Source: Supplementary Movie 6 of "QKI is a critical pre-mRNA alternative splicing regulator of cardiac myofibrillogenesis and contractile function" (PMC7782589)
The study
The authors use CRISPR/Cas9, targeting exon 3, to remove the RNA-binding protein QKI from human embryonic stem cells (hESCs), differentiate the cells into cardiomyocytes, and ask what QKI does in cardiomyocyte differentiation, maturation and contractile function.

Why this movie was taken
It belongs to a set comparing cardiomyocyte sheets from control H1 hESCs and from two QKI-deficient clones made from H1 (H1-7 and H1-8) at Day-15 and Day-30 of differentiation. This one shows a monolayer sheet from clone H1-8 at Day-30. Differentiation used CHIR-99021 and then IWP-2. There is one panel, in greyscale, apparently transmitted light; no fluorescent marker is described, so grey levels do not report any particular protein. Black bands at top and bottom are not part of the specimen. No clock or scale bar is visible in the frames supplied, and frame interval and magnification are not given. Many of the file's 279 frames are repeats (about 129 are distinct).

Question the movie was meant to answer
Does the sheet show spontaneous contractile movement, and if so how large is it, how regular, and how does it compare between different parts of the field?

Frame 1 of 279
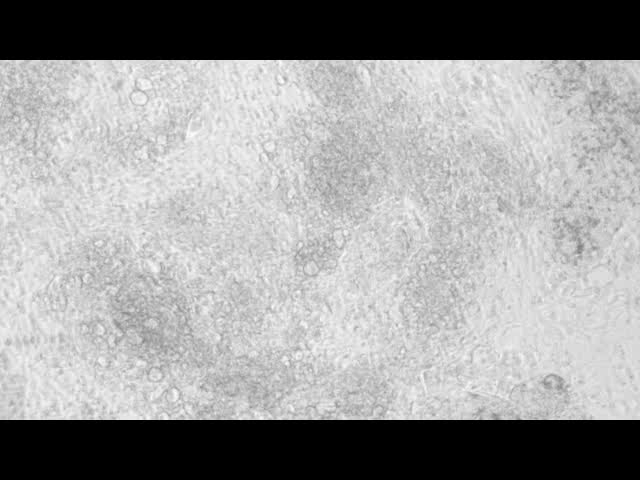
These cells are a Day-30 sheet grown from QKI-deficient hESCs (clone H1-8) and pushed toward the cardiac lineage, first by activating Wnt signalling with CHIR-99021, then by blocking Wnt secretion with IWP-2. In normal hESC-derived cardiomyocytes, spontaneous depolarisation lets calcium in through L-type channels, ryanodine receptors release more from internal stores, and calcium binding to troponin lets myosin pull on actin within sarcomeres. Gap junctions pass the excitation between cells, so a well-coupled sheet twitches together. QKI is an RNA-binding protein that regulates splicing, and in other work its targets include transcripts for sarcomere and cytoskeletal proteins; losing it could therefore weaken force generation even where cells adopt a cardiac fate.

Here the culture is confluent but uneven: dense, granular, probably multilayered patches merge into thinner regions, and a sparser, flatter area lies along one margin. Rounded, vesicle-like bodies cluster on the dense patches; they may be vacuoles, blebs or loosely attached dying cells. Transmitted-light contrast reflects thickness and refraction, so it cannot identify which cells are cardiomyocytes, nor resolve sarcomeres. One frame also cannot say whether the sheet is relaxed, contracted or quiescent. The test is whether the dense patches shorten rhythmically and drag their thinner neighbours with them.

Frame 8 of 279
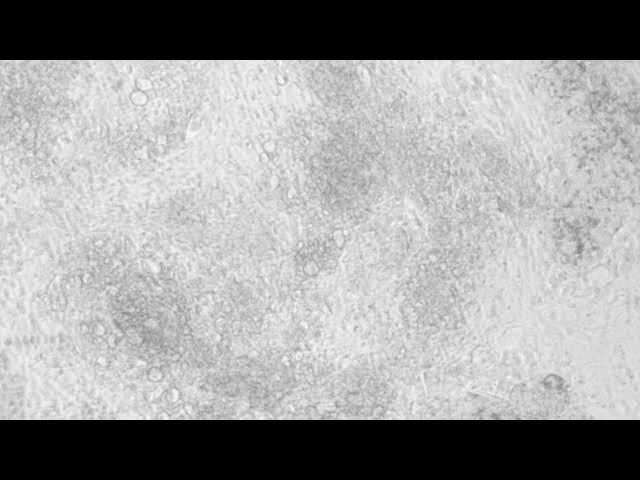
Part of the QKI-deficient sheet contracts in this interval, so at least some cells can still turn excitation into force. The dense central patch slides a short way toward the folded ridge, while the granular cells beyond the ridge move the opposite way, so the tissue between them shortens. Opposed movement of this kind is what active shortening produces; stage drift would carry everything in one direction. The patch is half-way through its shift by about frame 4 and close to its peak at frame 8.

The contraction is tiny: the fastest-moving cells travel only about a thousandth of the field's width, too little to see by eye in single frames. A second dense band, at the edge of the field across the thin area, moves slightly later. The sparse, flat cells and another equally dense patch stay still. The likely sequence is calcium release acting on sarcomeres in a few islands, with too little force, or too many non-contracting neighbours, to move the rest. Unlabelled cells cannot say which.

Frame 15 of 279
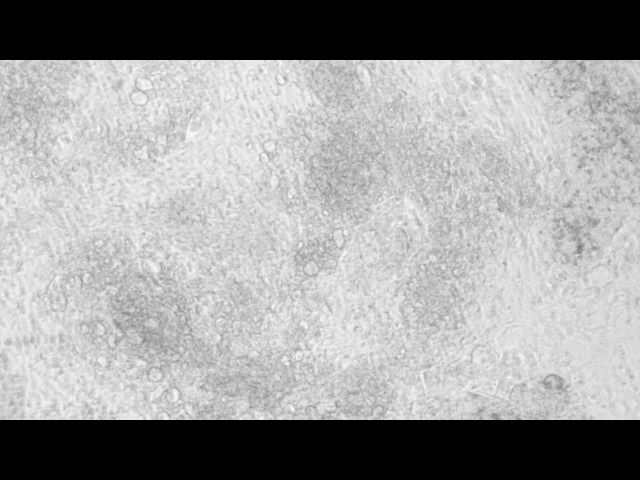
The contracting part of the QKI-deficient sheet holds its shortest length briefly and then lets go. The central patch stays near its peak until about frame 10, then slides back away from the ridge, and has returned half-way by frame 14. In cardiomyocytes, relaxation follows as calcium is pumped back into stores and leaves troponin, and stretched neighbours and titin help restore length; the return seen here is consistent with that but reports none of those steps directly.

The dense band at the edge of the field lags and is still mostly shortened at frame 15, so the islands do not let go together. The sparse, flat cells at the margin remain still, as they did during contraction. The paired rounded bodies beside the ridge keep their spacing, because they ride on the tissue and do not shorten themselves.

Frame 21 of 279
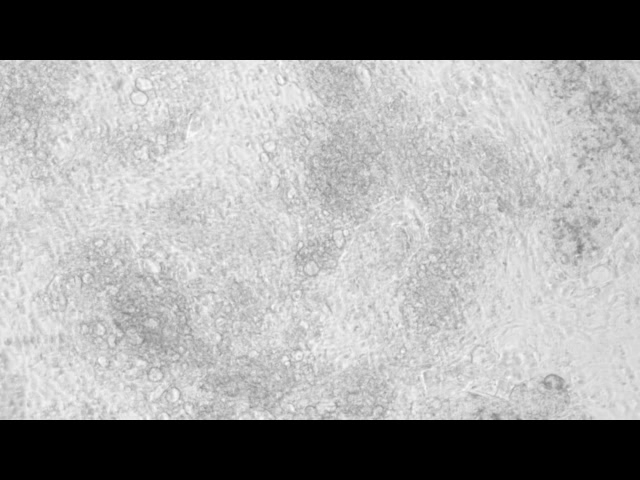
The QKI-deficient sheet is finishing its relaxation. The central patch creeps the last part of the way back from the ridge, having roughly a quarter of its contraction left at frame 21, and the dense band at the edge of the field passes its own half-way point about frame 17. The return is slower than the shortening that preceded it: the patch reached its peak within about eight frames and has now been lengthening for more than ten.

Fast shortening with a slower tail is the usual shape of a cardiomyocyte twitch, since calcium is released in a burst but cleared more gradually. That makes cardiac contraction a better reading than stage vibration or floating debris, which would not return with this shape. The movement remains too small to see without measuring it, and the sparse margin takes no part.

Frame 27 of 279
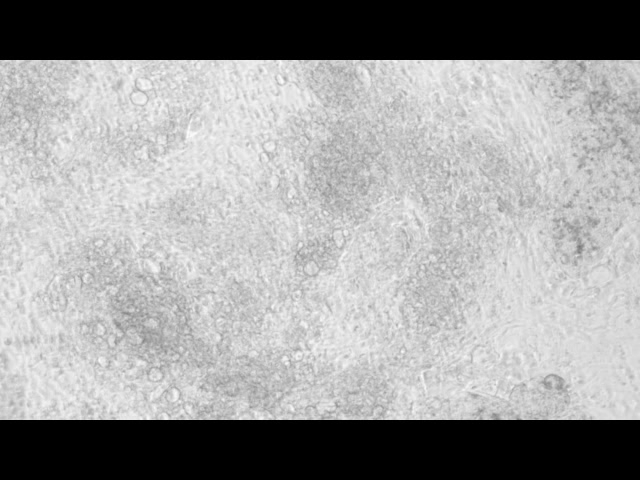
The contracting islands of the QKI-deficient sheet reach rest: by about frame 25 the central patch is back where it started, and it stays there to frame 27. The ridge is at its widest, as it should be when neither the patch nor the granular cells beyond it are pulling.

This is the pause between beats, when spontaneously active cardiomyocytes depolarise slowly toward their next firing threshold. One beat has therefore run from shortening to full rest in about 25 frames, and elastic recoil has erased it without leaving the tissue shifted. The elongated cells toward the sparse margin show almost no stretch at any stage, so little of the force reaches them. Because the frame interval is unknown, the beat cannot be given in seconds.

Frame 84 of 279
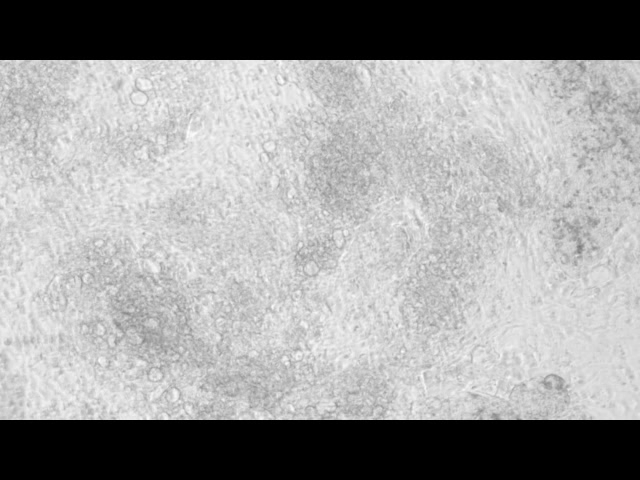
The QKI-deficient sheet beats twice more, so the first contraction belonged to a rhythm. The central patch shortens toward the ridge with peaks near frames 38 and 64, returns to rest after each, and is just starting the next contraction at frame 84. The successive onsets are about 27 and 29 frames apart, and the size is again about a thousandth of the field's width.

The granular cells beyond the ridge move toward the patch in each beat, so the two sides of the ridge draw together very slightly and then part. The dense band at the edge of the field keeps the same rhythm, with a slight delay. Shared timing suggests these islands are electrically coupled or follow one pacemaker, perhaps outside the field, although the still cells between them transmit little visible movement.

The ridge's crease also changes in sharpness, but slowly and not with the beats. That is probably a slow change in its tilt or focus, and is not evidence of contraction.

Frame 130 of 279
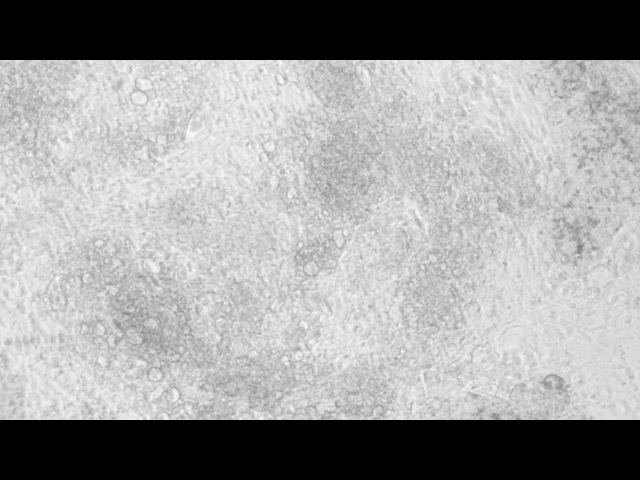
The QKI-deficient sheet keeps its rhythm, with two more contractions peaking near frames 91 and 117 and a return close to rest by frame 130. The central patch again leads by a frame or two, and the granular cells beyond the ridge and the dense band at the edge of the field follow. The onsets are about 26 frames apart, so the pacing is steady within what repeated frames allow.

Each beat moves the same cells along the same path. That argues for fixed contractile islands, where sarcomeres are organised well enough to pull, set in tissue that does not contract. The sparse marginal cells and the other large dense patch again show no beat, so thickness alone does not predict contraction. Those quiet cells could be non-cardiomyocytes, or cardiomyocytes whose sarcomeres are too poorly built to shorten.

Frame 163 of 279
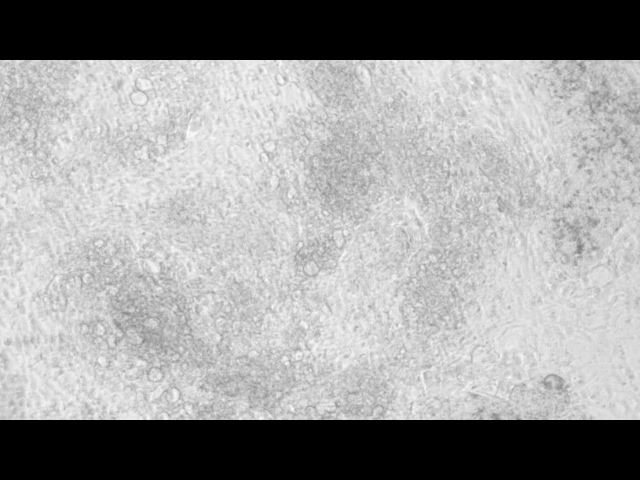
The QKI-deficient sheet contracts once more, and the next beat is just beginning at frame 163. The central patch is half-way shortened by about frame 139, peaks near frame 144 and is half-way back by frame 149, with the cells beyond the ridge again drawing toward it. The beat is among the larger ones so far, although all are within about a tenth or two of one another in the central patch.

The other islands follow and let go later, by up to about four frames. A delay that is longer in relaxation than in onset suggests the islands also differ in how fast they clear calcium or recoil, though repeated frames make the exact figure coarse.

The crease on the ridge continues its slow change in appearance, unrelated to this beat.

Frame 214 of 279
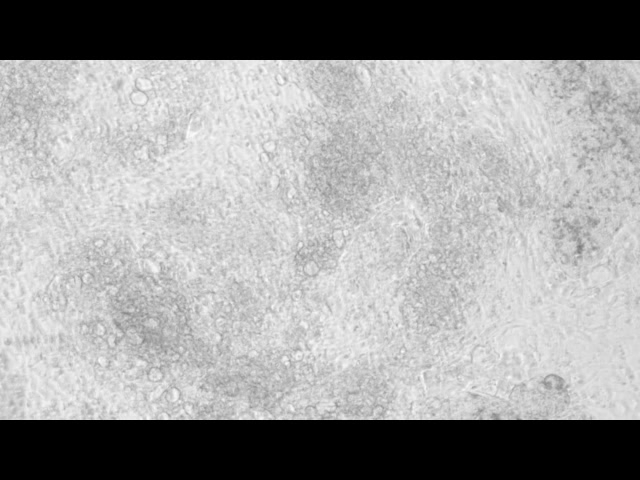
The QKI-deficient sheet contracts twice more, with peaks near frames 170 and 197, and is back at rest by frame 214. The central patch shortens toward the ridge with as much excursion as in earlier beats, so the contraction is neither fading nor building up. Rundown of calcium stores or energy supply over this recording is therefore unlikely.

The cells beyond the ridge and the dense band at the edge of the field keep time with it. The sheet does not thin, tear or draw together between beats, so its attachments hold and its resting tension is stable.

The ridge looks softer here, at a moment when the contracting cells are at rest. Its appearance therefore depends on something slower than the beat, such as a small change in focus or tilt.

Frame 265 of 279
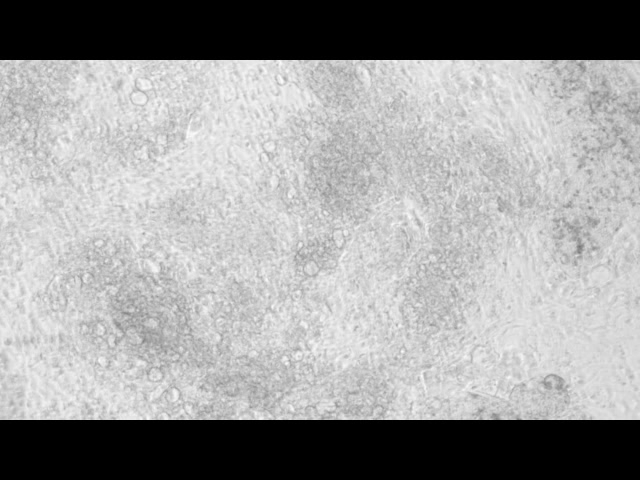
The QKI-deficient sheet beats twice more, peaking near frames 224 and 251, and rests again at frame 265. The central patch contracts with its usual size and spacing, about 26 to 27 frames between onsets.

The follower islands are less constant. In the beat near frame 224 the cells beyond the ridge move about half as far as usual while the central patch pulls normally, and they recover by the beat near frame 251. This could be incomplete conduction into a weakly coupled neighbour, but frames are heavily repeated here, so part of the movement may have been lost in compression.

The crease is sharper again at frame 265, when the islands are at rest as they were at frame 214. The two looks at the same mechanical stage confirm that the crease does not report contraction. Calcium imaging with sarcomere staining would show whether the quiet cells fire without pulling or do not fire at all.

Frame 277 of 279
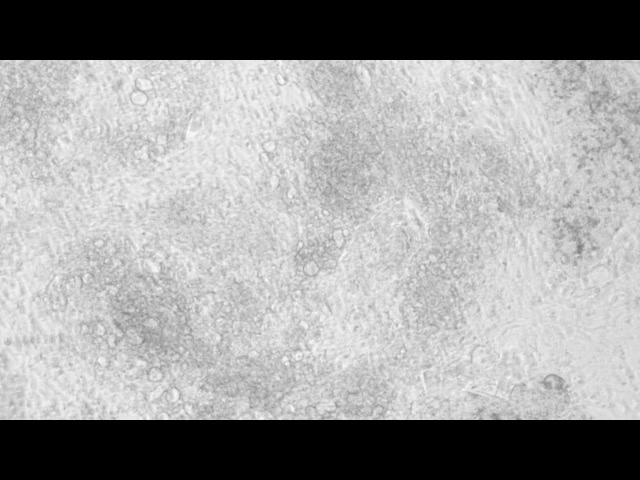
The QKI-deficient sheet closes the recording in mid-beat. The central patch rests until about frame 270, is half-way shortened by frame 272 and lies near its peak at frame 277, with the cells beyond the ridge drawn toward it and the two sides of the ridge very slightly closer.

This is the eleventh contraction. Onsets in the central patch have been 25 to 29 frames apart, which is regular given the repeated frames, and its excursion has varied by only about a tenth. The weakness therefore does not come from an erratic rhythm there. It lies in size and extent: the largest movement is about a thousandth of the field's width, and only about an eighth of the field clearly moves. Another large dense patch and the sparse margin stay still.

In the control Day-30 sheet of the same set, nearly all the field moves, by more than ten times as far on screen, if magnifications match. Weak force from few islands fits poor sarcomere assembly after loss of QKI, but fewer cardiomyocytes would look similar.

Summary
In a working hESC-derived cardiac sheet, calcium release activates sarcomeres and gap junctions spread excitation, so shortening cells pull on their neighbours. This QKI-deficient sheet (clone H1-8, Day-30) still does so, but weakly and in a few islands. The dense central patch shortens toward the folded ridge eleven times, peaking near frames 9, 38, 64, 91, 117, 144, 170, 197, 224, 251 and 277. The granular cells beyond the ridge move the opposite way, which marks active shortening and not drift. A dense band at one edge of the field and cells at the opposite edge keep the same rhythm, slightly later.

The movement is too small to notice in single frames. The faint, repeated brightness changes in the kymograph, whose line crosses the central patch, fit these beats. The sheet neither detaches nor tightens. Real times are unknown.

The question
The sheet contracts spontaneously. In the central patch the largest excursion is about a thousandth of the field's width. Onsets are 25 to 29 frames apart (mean about 27) and size varies by about a tenth, so the beating there is regular within the limits of repeated frames.

Regions differ strongly. About an eighth of the field clearly moves; another large dense patch and the sparse margin do not. The other islands start one or two frames after the central patch and relax later still, so they are nearly but not exactly in step.

In the control Day-30 sheet nearly the whole field moves, more than ten times as far on screen. The other clone, H1-7, at Day-30 shows similarly small, local and rarer movement, while H1-8 at Day-15 moved more widely. These comparisons assume equal magnification and frame rate. They link weak contraction to loss of QKI but do not give the cause.

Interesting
First, separate islands share one rhythm with small delays, although much of the tissue between them barely moves. They are probably coupled through cells that conduct but pull little, or follow a pacemaker outside the field. Confidence in the rhythm is high, in the coupling low. Calcium or voltage imaging of the gaps would test it.

Second, rhythm is preserved while force is not. In other work, loss of QKI disrupts sarcomeres in adult mouse hearts and changes splicing of sarcomere genes such as ACTN2, NEBL and TTN, as well as calcium-handling genes (PMC10202634). Poor sarcomeres could explain weak pull with intact pacing, but fewer cardiomyocytes could too. Staining for cardiac troponin T, alpha-actinin, vimentin and connexin 43 would separate these.

Third, the ridge's crease changes appearance slowly (compare frames 84 and 214, both away from a peak) and not with the beats. It is probably a focus or tilt change, so a striking local change is a poor guide to contraction here. The rounded, vesicle-like bodies on the dense patches ride along passively; whether they are vacuoles, blebs or dying cells is a guess that viability and membrane staining would test.

